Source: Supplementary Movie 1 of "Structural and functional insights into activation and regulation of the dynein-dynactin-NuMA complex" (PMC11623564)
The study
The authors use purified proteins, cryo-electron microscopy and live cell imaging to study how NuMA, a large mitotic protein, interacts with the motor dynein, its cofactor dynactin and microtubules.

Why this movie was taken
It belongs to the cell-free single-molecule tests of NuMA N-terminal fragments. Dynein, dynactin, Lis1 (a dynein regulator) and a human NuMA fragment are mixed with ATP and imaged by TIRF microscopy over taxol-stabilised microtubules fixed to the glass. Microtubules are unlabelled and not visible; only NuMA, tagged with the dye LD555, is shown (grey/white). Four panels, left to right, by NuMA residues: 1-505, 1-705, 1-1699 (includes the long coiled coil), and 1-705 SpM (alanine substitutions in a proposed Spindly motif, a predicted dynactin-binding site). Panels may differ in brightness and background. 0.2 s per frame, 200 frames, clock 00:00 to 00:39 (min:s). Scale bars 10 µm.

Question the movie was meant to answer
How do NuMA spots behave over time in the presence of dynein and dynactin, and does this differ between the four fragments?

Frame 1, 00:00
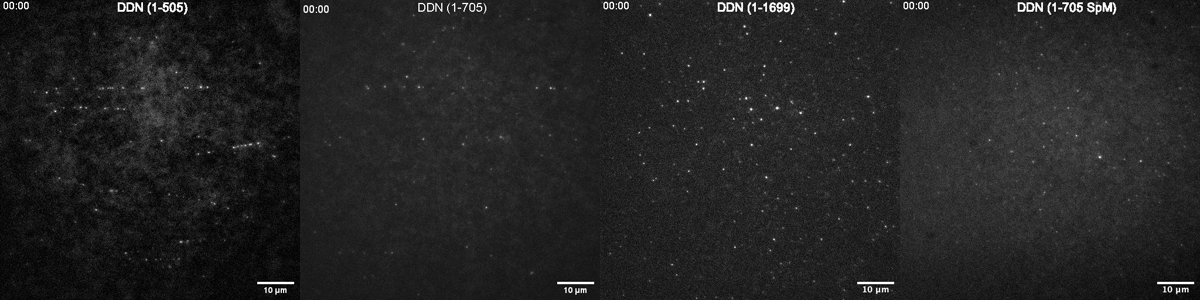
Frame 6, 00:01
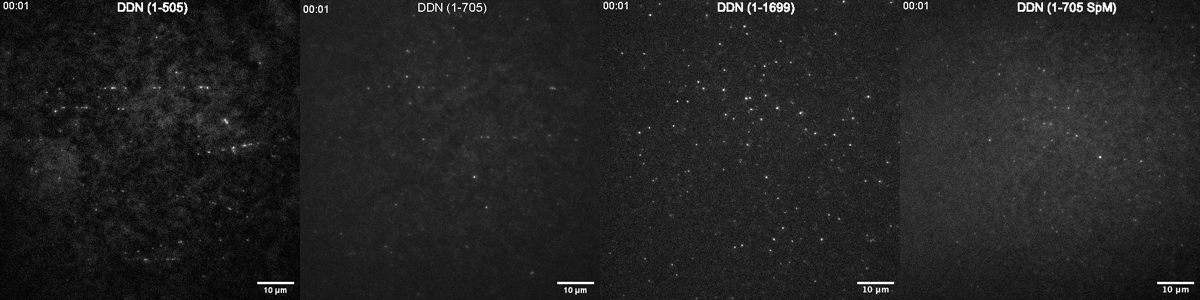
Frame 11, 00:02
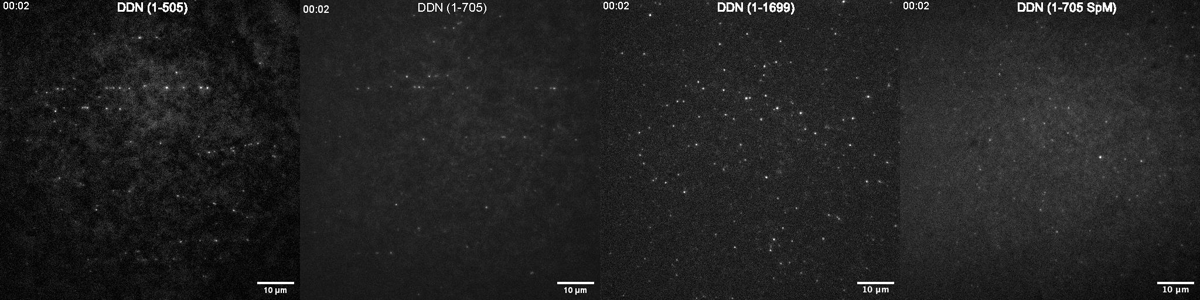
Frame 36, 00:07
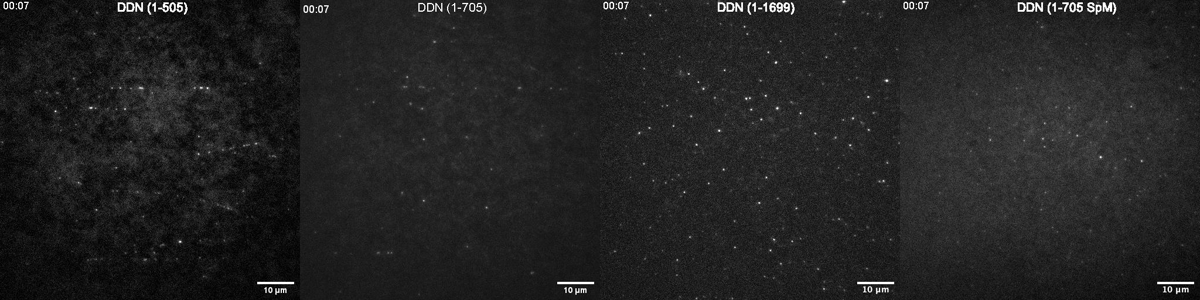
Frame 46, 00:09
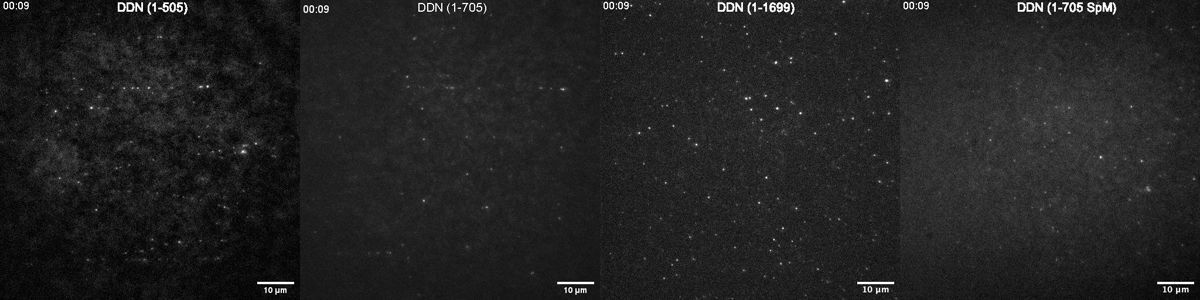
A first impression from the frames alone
A truncation inside the proposed motif walks well, but alanines in that motif nearly abolish runs. Seen: 1-505 gives 59 counted directed tracks and the mutant 2. Known from other work: the motif has been placed at residues 492-513 (PMC12651242), so 1-505 keeps only part. Inference: the retained first part may suffice, or sequence after 505 may be inhibitory unless an intact motif overcomes it, or the substitutions may disturb the coiled coil. Microtubule number per panel is unknown.

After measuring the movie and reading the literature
Shortened NuMA walks because its motif is intact
In this one movie a shortened NuMA fragment drives about 41-48 dynein runs while a longer one with four altered residues drives only a handful, and this is no paradox, because the shortened fragment keeps the whole dynactin-binding motif and the altered residues lie about 85 positions before the cut.

What cannot be tested comes first. Microtubules are unlabelled, so this movie gives no runs per microtubule, and no experiment with the alanines inside 1-505 was found. The cause of the mutant's failure is therefore inferred.

Dynein needs an adaptor to walk steadily with dynactin. Adaptors carry a short "Spindly motif" that touches dynactin's pointed end. The first reader saw NuMA 1-505 running well while 1-705 with alanines in the motif barely ran, and thought the 505 cut passes through the motif.

The contrast is real in the one field shown for each. A strict tracker found 41-48 runs for 1-505, with 0-2 in shuffled movies, and none for the mutant. None is too few: by eye the mutant has about 6 faint runs. The first count of 59 resembles my looser count, which chance links inflate. A link-free scan agrees in direction, 2838 moving voxels against 158. Artificial movers of typical brightness were recovered 37-39 times in 40 in the mutant panel, but dim ones once in 40. One measure went the other way: runs per length of used track differed only 1.6-fold, but on two mutant tracks and blind to silent microtubules.

The premise is wrong. The 492-513 placement is printed in a 2025 review. The source paper models the motif at residues 407-413 and draws the alanines at 413, 416, 418 and 421, so 1-505 keeps all of it. Earlier cell work agrees that 1-505 recruits dynein and the alanine mutant of 1-705 does not. It also found 414-505 necessary, so the modelled core alone is not the whole story. Nor is the tail to 705 generally inhibitory: wild-type 1-705 runs more often and faster than 1-505.

The comparison is already published. Extended Data Fig. 1d plots this pair per microtubule length, n = 29 and 40 microtubules, with a drop of roughly tenfold. The mutant also fails to gather peroxisomes: in one cell each, peak-to-mean rises from 8.6 to 29 for 1-705 and stays near 10 for SpM, and Fig. 5 and Extended Data Fig. 8 agree.

Mutant dimers form, but weakened pointed-end contact and local coiled-coil damage are not separated. The finding is true in pixels, mistaken in its reading, and already in the source paper.

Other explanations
1. The cut at 505 splits the motif and the first part suffices. For: a 2025 review prints 492-513. Against: alignment, model and alanines lie at 406-421. About 0.02. I did not establish where the review's number comes from.
2. Sequence after 505 inhibits unless the motif is intact. Against: wild-type 1-705 has higher run frequency and velocity than 1-505. Does not exclude a conditional effect; needs the alanines in 1-505. About 0.04.
3. The alanines disturb the local coiled coil. For: the altered residues sit at the start of CC2, mostly outside the modelled core, and 414-505 is needed in cells. Against: SpM is a dimer, 193 kDa, which does not test local packing. About 0.25 as main cause; can coexist with weakened pointed-end contact.
4. Few microtubules or poor contrast in the SpM panel. For: microtubules unseen; dim movers were recovered only 1/40 and the strict tracker missed about 6 faint runs. Against: recovery of typical-brightness movers and the paper's frequency per microtubule length. About 0.03 as sole cause; it may inflate the ratio here.

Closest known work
Nearest: PMC11623564, the source (opened): same proteins, same pair, quantified; nothing is left as new. PMC6037482 (opened passages): Okumura 2018, in cells; 1-505 recruits cortical dynein, 1-213 and 414-505 are required, and the alanine mutant of 1-705 does not recruit; differs in scoring recruitment, not runs. PMC11812572 (opened passages): purified NuMA 1-705 activates dynein with dynactin and Lis1; I saw neither SpM nor 1-505 tested in those passages. PMC12651242 (opened passages): review giving 492-513. PMC9481740 (abstract only): Spindly's own motif and CC1 box are hidden in its closed form.

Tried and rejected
Loose tracker count for 1-505: 33 of 74 in a shuffle, replaced by a strict count. Strict SpM count of 0: too low, since about 6 runs are visible. Per-track-length ranking: unusable, and went against the contrast. Poor contrast as sole cause: rejected for typical brightness only. One SpM spot near x 240, y 50 moves back and forth for about 26 s; a single spot, no claim. Full slope scan timed out; replaced by a near-horizontal one.

